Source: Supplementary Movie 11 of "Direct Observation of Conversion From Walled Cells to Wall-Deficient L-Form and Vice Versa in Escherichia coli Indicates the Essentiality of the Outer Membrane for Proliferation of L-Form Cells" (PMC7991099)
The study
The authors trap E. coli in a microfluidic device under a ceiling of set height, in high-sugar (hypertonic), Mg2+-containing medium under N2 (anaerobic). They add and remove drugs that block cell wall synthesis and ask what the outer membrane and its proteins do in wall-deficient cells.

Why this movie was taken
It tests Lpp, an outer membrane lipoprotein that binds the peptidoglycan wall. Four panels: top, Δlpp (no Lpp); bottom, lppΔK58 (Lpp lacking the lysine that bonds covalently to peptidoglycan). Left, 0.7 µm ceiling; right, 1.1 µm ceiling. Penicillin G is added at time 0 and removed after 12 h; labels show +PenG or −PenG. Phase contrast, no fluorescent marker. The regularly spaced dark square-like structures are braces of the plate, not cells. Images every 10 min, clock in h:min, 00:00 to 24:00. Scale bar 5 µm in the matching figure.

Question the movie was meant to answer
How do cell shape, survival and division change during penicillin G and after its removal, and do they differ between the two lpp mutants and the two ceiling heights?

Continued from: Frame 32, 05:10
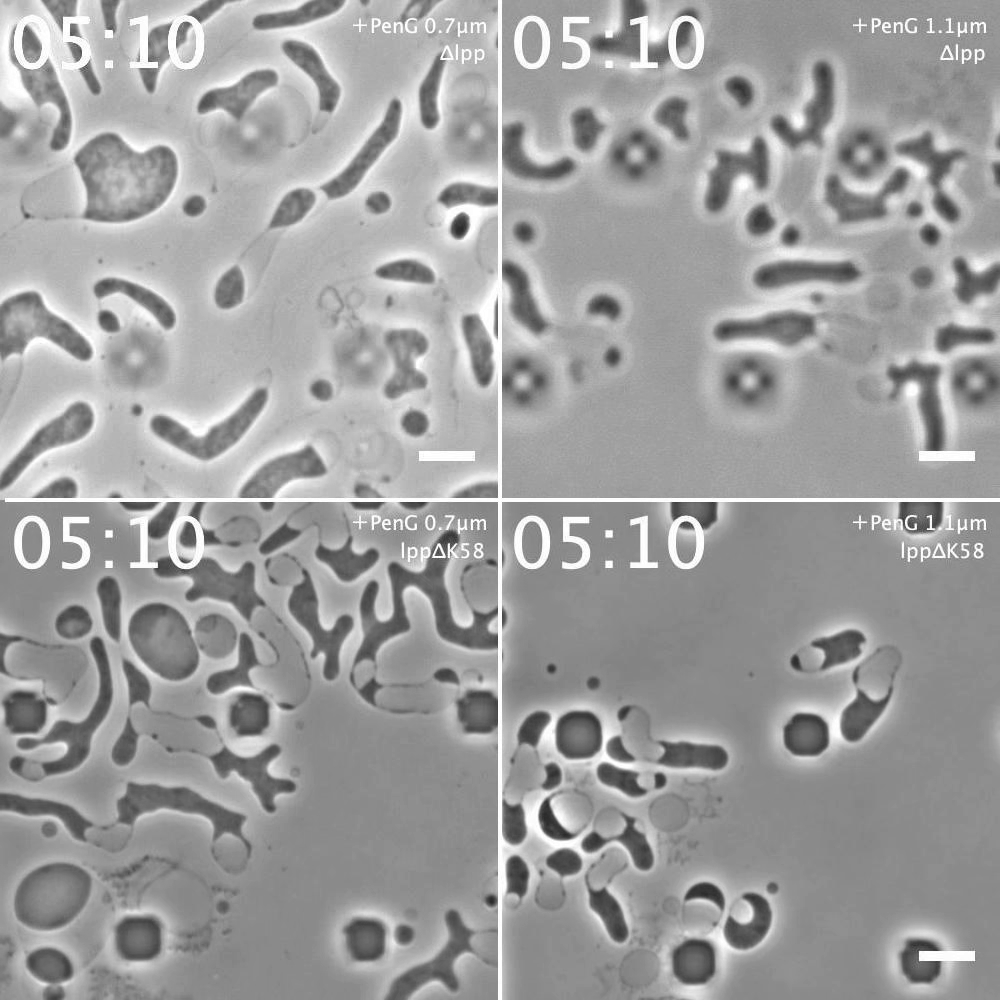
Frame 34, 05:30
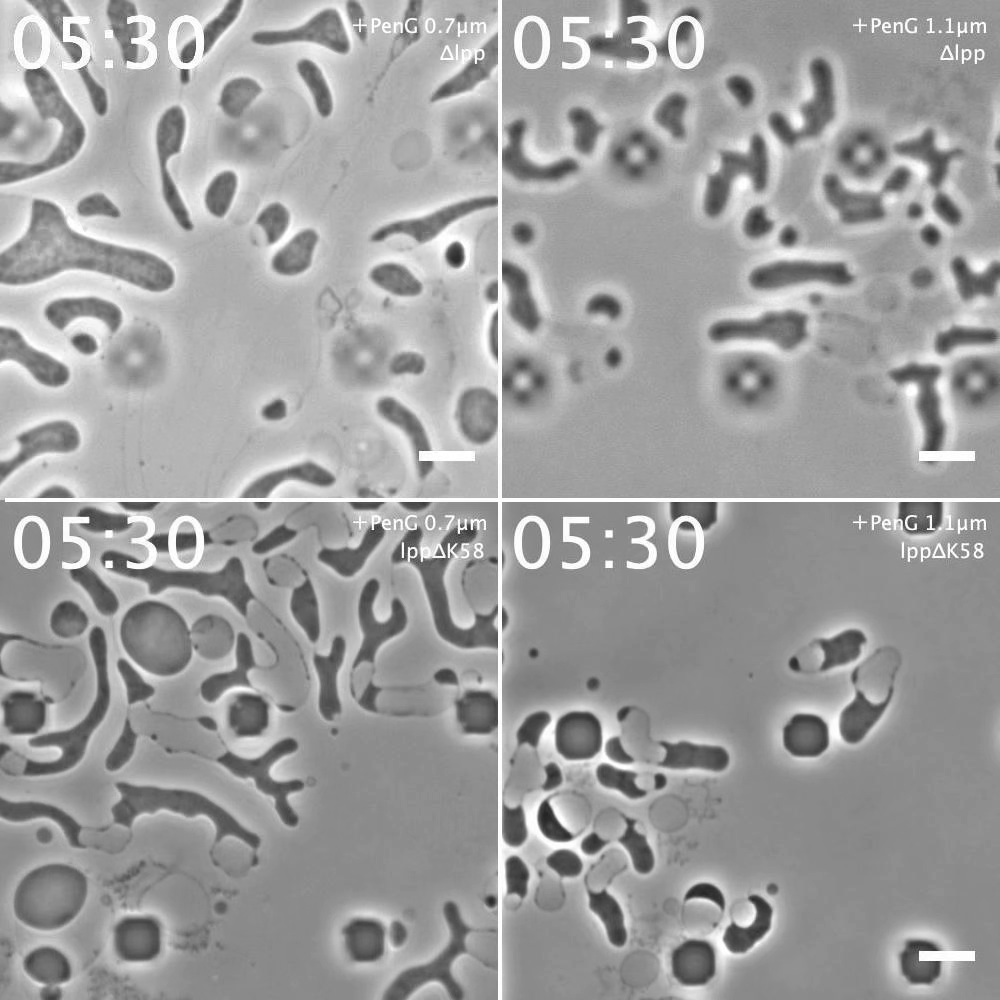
Surviving cells of both mutants keep partitioning their cytoplasm. Under 0.7 µm, two branched lppΔK58 cells separate by 05:30: one breaks into upper and lower pieces, and a neighbouring network comes apart at its junction, while a third narrows to a waist but stays continuous. This population is therefore not only failing; living cells still divide beside the grey ovals, which do not change in this interval. At 1.1 µm, one Δlpp arm apparently separates.

Δlpp cells under 0.7 µm also reshape strongly. A broad body beside a large pale pocket extends a thick arm by 05:20, then becomes a long branched cell, again suggesting a soft envelope that lets cytoplasm redistribute. A four-lobed cell apparently pinches into a small round piece and a larger lozenge by 05:20. The three-mass chain is still bridged at 05:20, but the cells then shift too much to tell whether it separates. An arched cell and its small neighbour clearly flank one pale compartment by 05:30, probably within a shared outer membrane.

At 1.1 µm, lppΔK58 changes little. The condensed crescent becomes ragged but has not lysed, so condensation need not cause immediate rupture.

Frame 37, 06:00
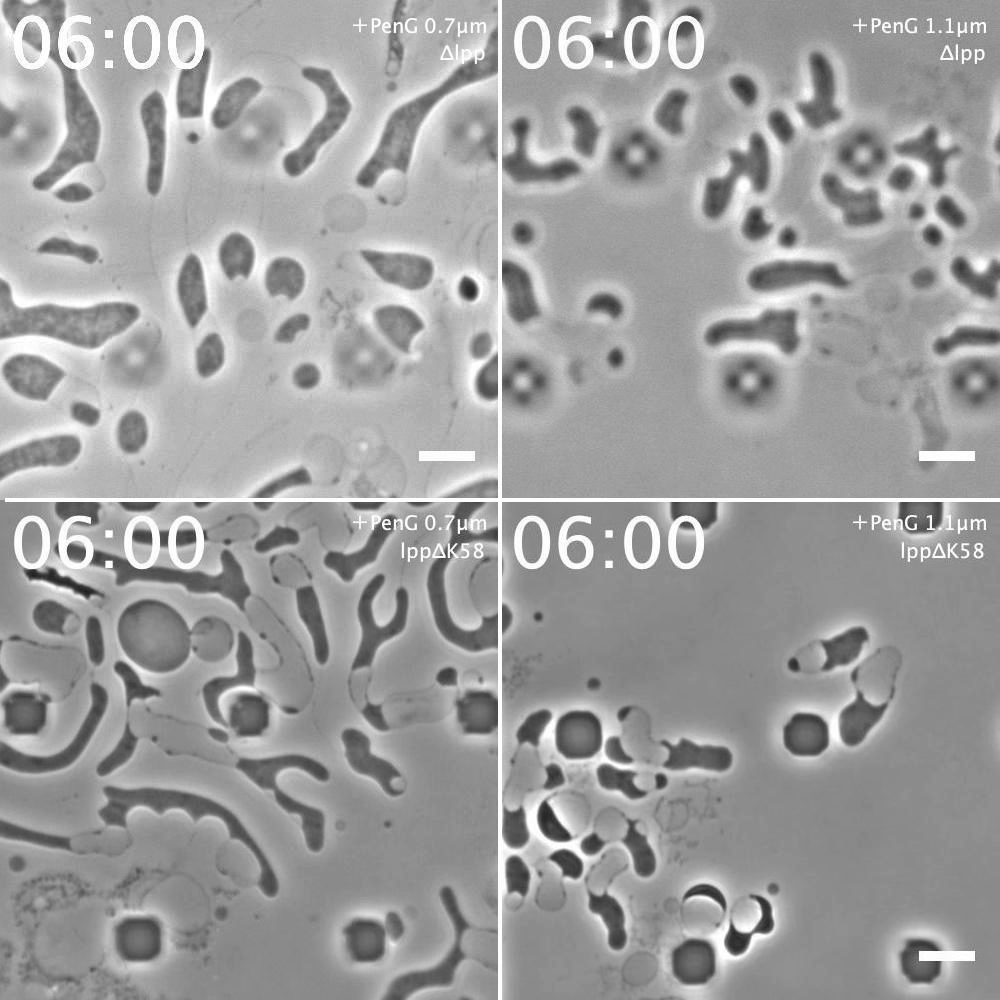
Δlpp cells under 0.7 µm again divide their cytoplasm before their outer membrane. A cell with a narrow waist becomes two masses by 05:40, joined by a pale pocket that then shrinks. The arched cell and its small neighbour move apart by 06:00, drawing their shared compartment into a tapering bridge. A broad body extends a thin arm by 05:50, then loses it by 06:00; it may have retracted or shed its tip.

At 1.1 µm, an angled Δlpp cell separates in two, but a T-shaped one lyses abruptly between 05:50 and 06:00. Its pale ghost keeps the cell's outline, so some envelope probably outlasts the cytoplasm.

In lppΔK58 under 0.7 µm, a long curved cell separates, while two grey ovals rupture by 05:40, leaving debris: an outer membrane enclosing spilled cytoplasm can delay rupture but may still fail. The oval formed at 05:10 stays sealed. Another cell turns black and jagged by 06:00. At 1.1 µm, the ragged crescent darkens further without bursting, while an empty shell crumples.

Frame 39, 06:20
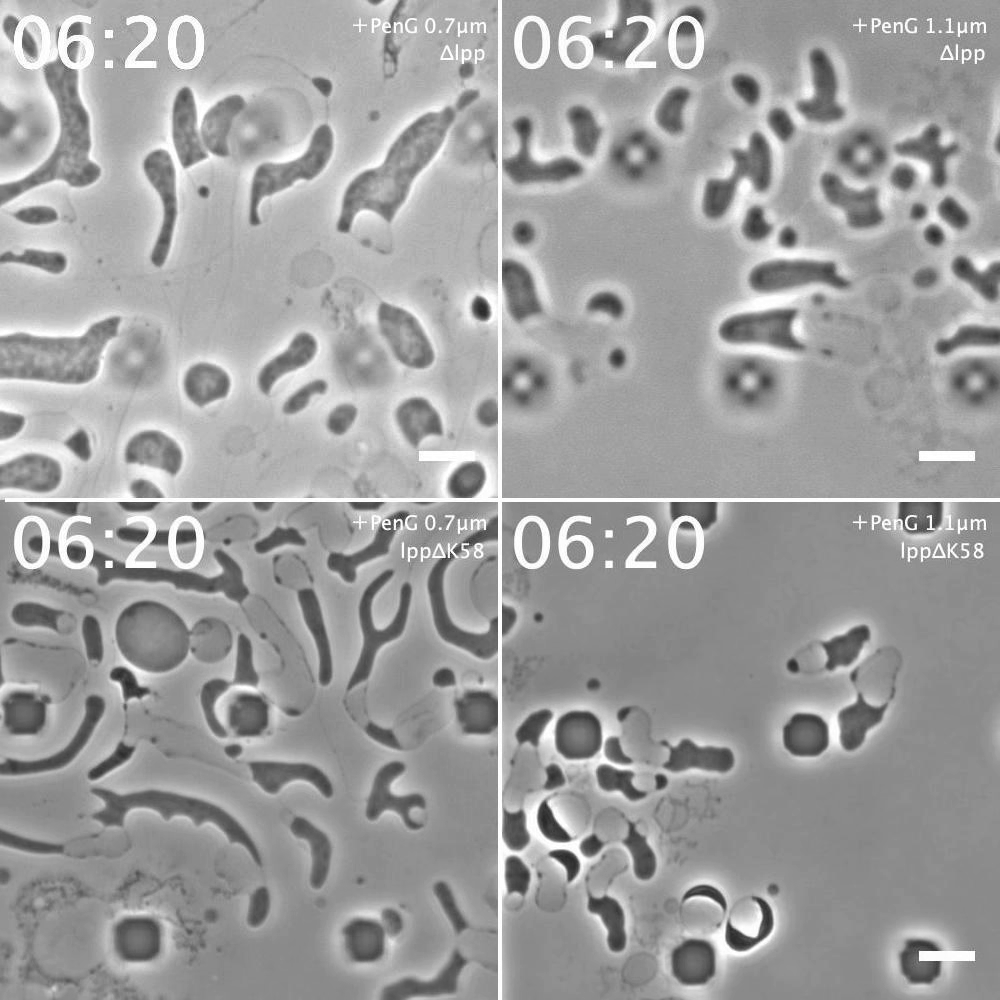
Penicillin-treated cells keep splitting their cytoplasm, and in lppΔK58 condensation is again leading to lysis. Under 0.7 µm, the waisted, branched lppΔK58 cell finally becomes two separate masses by 06:10, and a long scalloped cell thins near its tip, then releases a short piece by 06:20. A bent Δlpp cell similarly narrows and leaves a small tip beyond a thin thread, probably drawn-out envelope. Other Δlpp cells round up or broaden, so reshaping still goes both ways.

Among lppΔK58 at 0.7 µm, the black, jagged cell becomes debris by 06:10. Two neighbouring masses, already apart and linked only by a pale thread, both darken, so condensation can strike sister pieces together. The empty shell left by the C-shaped cell that burst at 04:50 collapses by 06:10. At 1.1 µm, one more cell condenses into a crescent, and the ragged crescent smooths and spreads around its pocket, while the older crescent remains intact; the time from condensation to rupture evidently varies.

The lysed Δlpp cell's ghost at 1.1 µm largely disperses by 06:10, so its envelope outlasted the cytoplasm only briefly.

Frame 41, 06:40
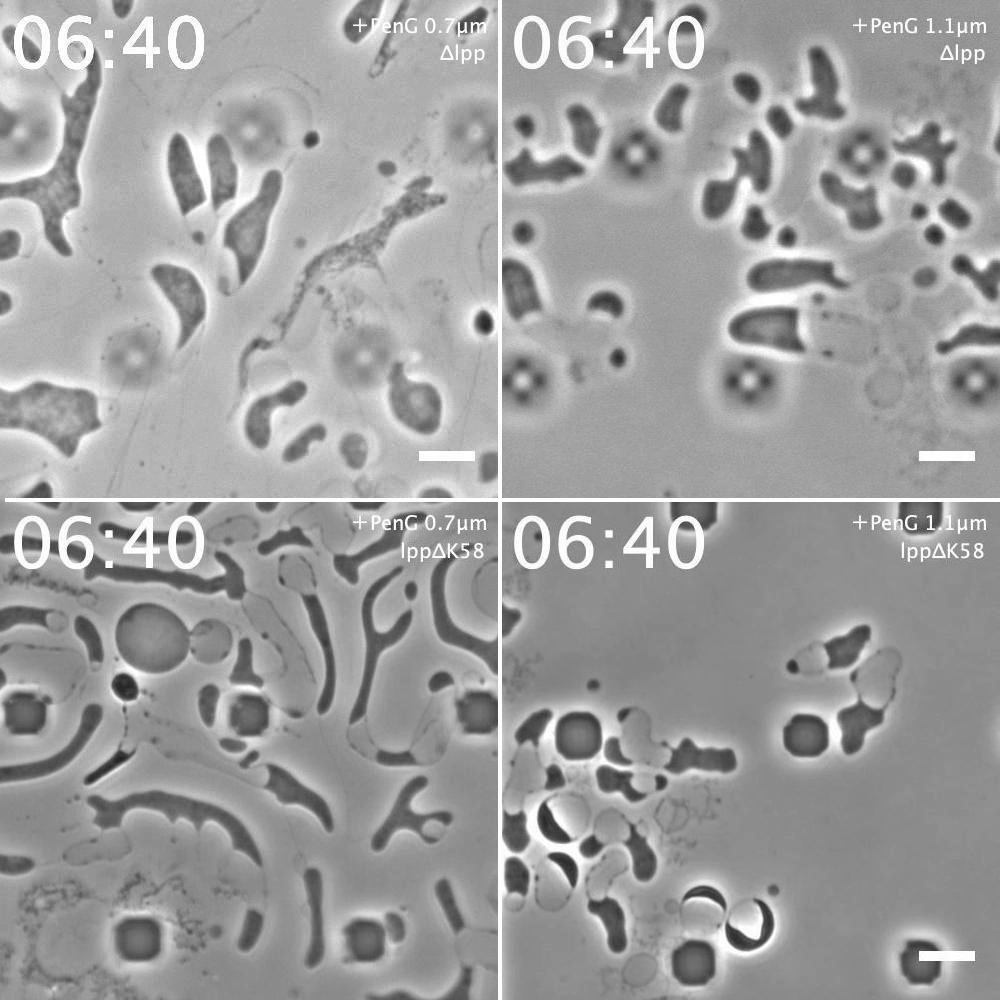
Penicillin-treated cells keep reshaping and splitting, but a large Δlpp cell under 0.7 µm now lyses abruptly. Its cytoplasm is still intact at 06:30, as it stretches an arm past its pale pocket; by 06:40 only a granular, drawn-out remnant is left. It never condensed visibly, so condensation is not a required step toward lysis. Sudden membrane rupture is more likely here, perhaps because reshaping stretched the envelope. Nearby, a club-shaped Δlpp cell becomes a tapered crescent, so neighbours remain soft and alive.

In lppΔK58 at 0.7 µm, a forked cell sheds an arm tip and a C-shaped cell beside a brace appears to separate in two by 06:40. The condensed, jagged mass rounds into a compact, dark body, probably pulled in by membrane tension after its cytoskeletal or wall support is lost.

At 1.1 µm, another lppΔK58 crescent spreads around its pocket while the older ones hold. A branched Δlpp cell sheds an arm, and another shortens and broadens beside its pocket.

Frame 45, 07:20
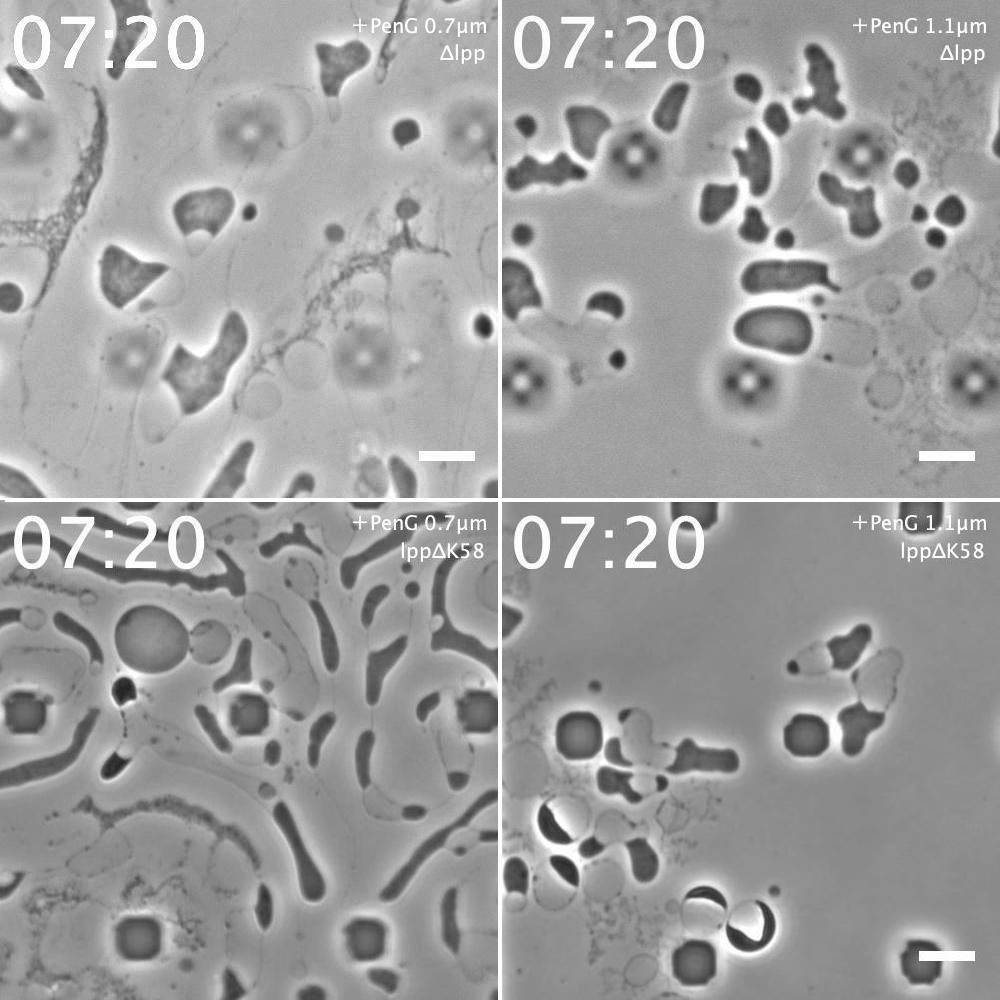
Penicillin-treated cells now lyse in both mutants at both heights, often without first condensing. Under 0.7 µm, the large branched Δlpp cell turns granular by 06:50, and a long scalloped lppΔK58 cell does so by 07:20. At 1.1 µm, the star-shaped Δlpp cell is lost by 07:10. Several ordinary-looking lppΔK58 cells also give way to debris and pale shells by then, while the condensed crescents beside them persist. Condensation may therefore be a long-lived, possibly non-viable state rather than a countdown to rupture.

Surviving Δlpp cells under 0.7 µm shorten and broaden from slender forms into wedges. Pale pockets open at one end, some with a smooth outline extending past the cytoplasm, so the inner membrane has probably drawn back within a looser outer membrane.

Partitioning also continues: a forked lppΔK58 cell under 0.7 µm separates into several pieces by 07:00, with fine threads still linking some. At 1.1 µm, a Δlpp piece detaches from its branched partner by 07:00.

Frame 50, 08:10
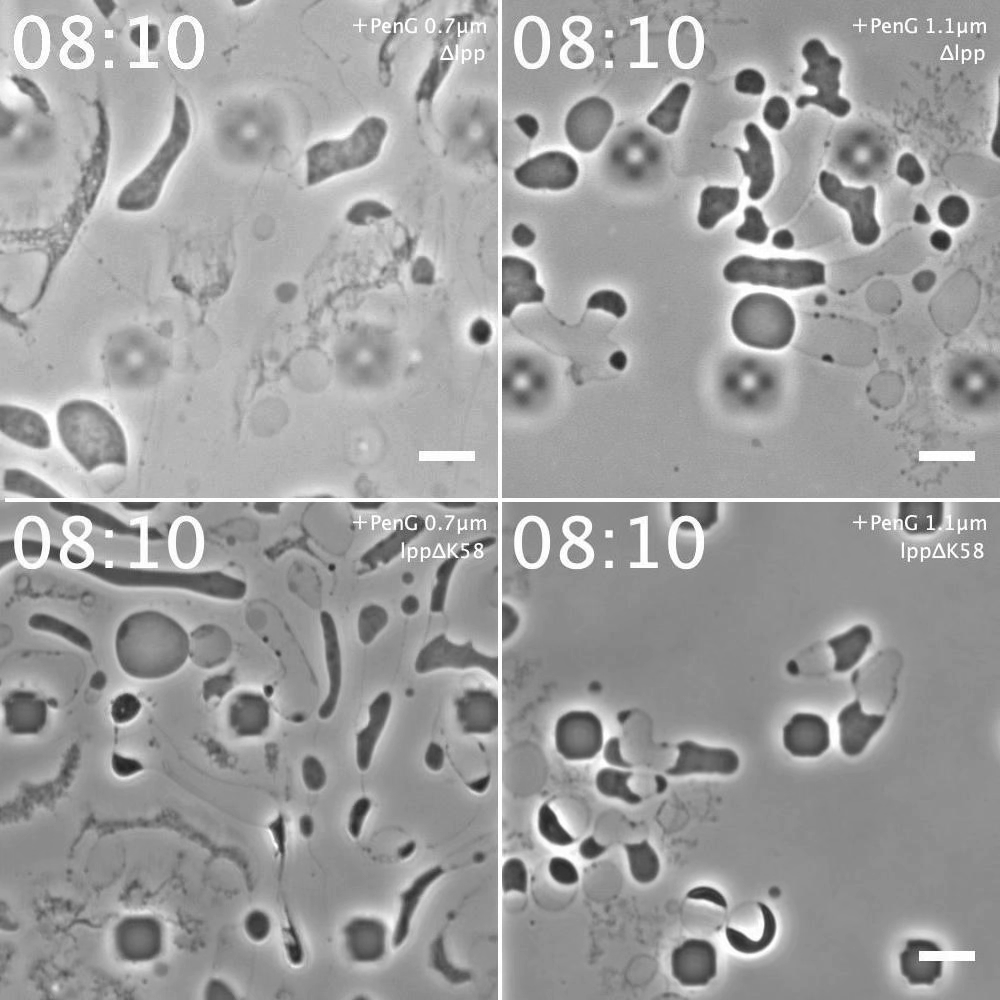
Wall-less Δlpp cells are now mostly changing shape rather than dividing. Under 0.7 µm, a wedge-shaped cell rounds into a smooth oval with a pocket at one end by 08:00, while another becomes slender. A third broadens, then collapses to jagged remains by 07:40 that slowly disperse; abrupt failure again follows reshaping, probably through membrane rupture. At 1.1 µm, a scalloped and an angular Δlpp cell smooth into ovals by 07:40, and a broad one becomes round and more uniform by 08:10. Surface tension with no wall to oppose it could explain the rounding, though lost texture could also mean early death.

In lppΔK58 under 0.7 µm, failure dominates. A long dumbbell-shaped cell ripples by 07:30, then shrinks into black fragments joined by a thread by 07:50, probably as cytoplasm loses water inside its envelope. Several neighbours become granular without clear condensation, including a long curved cell by 08:10. At 1.1 µm, lppΔK58 hardly changes and its crescents persist, supporting condensation as a long-lived state.

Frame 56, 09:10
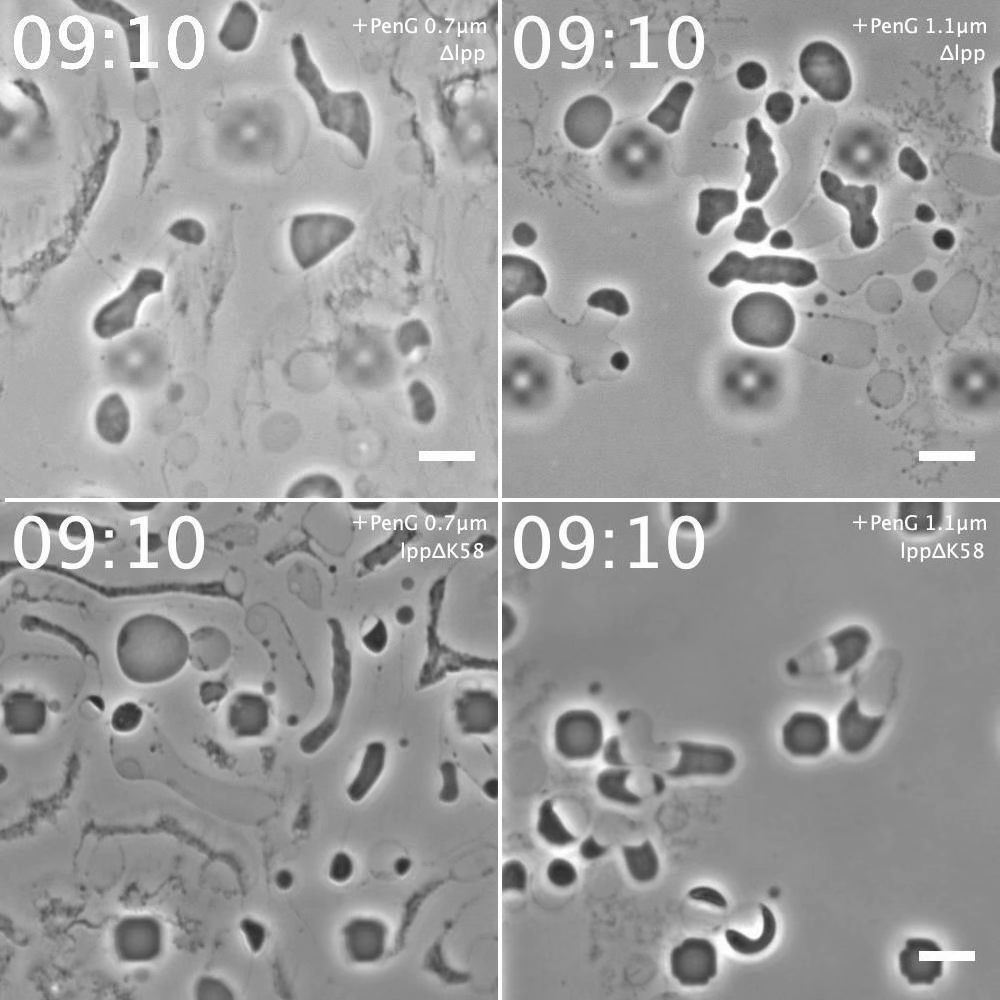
Slender Δlpp cells under 0.7 µm are dividing again, so their shape change at 08:10 was a pause or prelude rather than an end to division. One elongates until 08:40, develops narrow waists by 08:50 and becomes three unequal masses by 09:00. This resembles the beading of a thin membrane tube with excess surface, although residual division machinery remains possible. A club-shaped neighbour also elongates, probably sheds its wider end by 08:40, then broadens into a wedge.

At 1.1 µm, a scalloped Δlpp cell rounds into an oval by 08:40. An older oval lyses by 09:00, while other rounded cells persist, so rounding alone does not predict death.

In lppΔK58 under 0.7 µm, more cells turn granular, including the long one by 08:30 and a broad one by 09:10. A dark mass vanishes by 09:10 as an adjoining pale compartment turns grey, probably cytoplasm released inside a still-sealed outer membrane. Another cell condenses beside a pocket. At 1.1 µm, lppΔK58 barely changes.

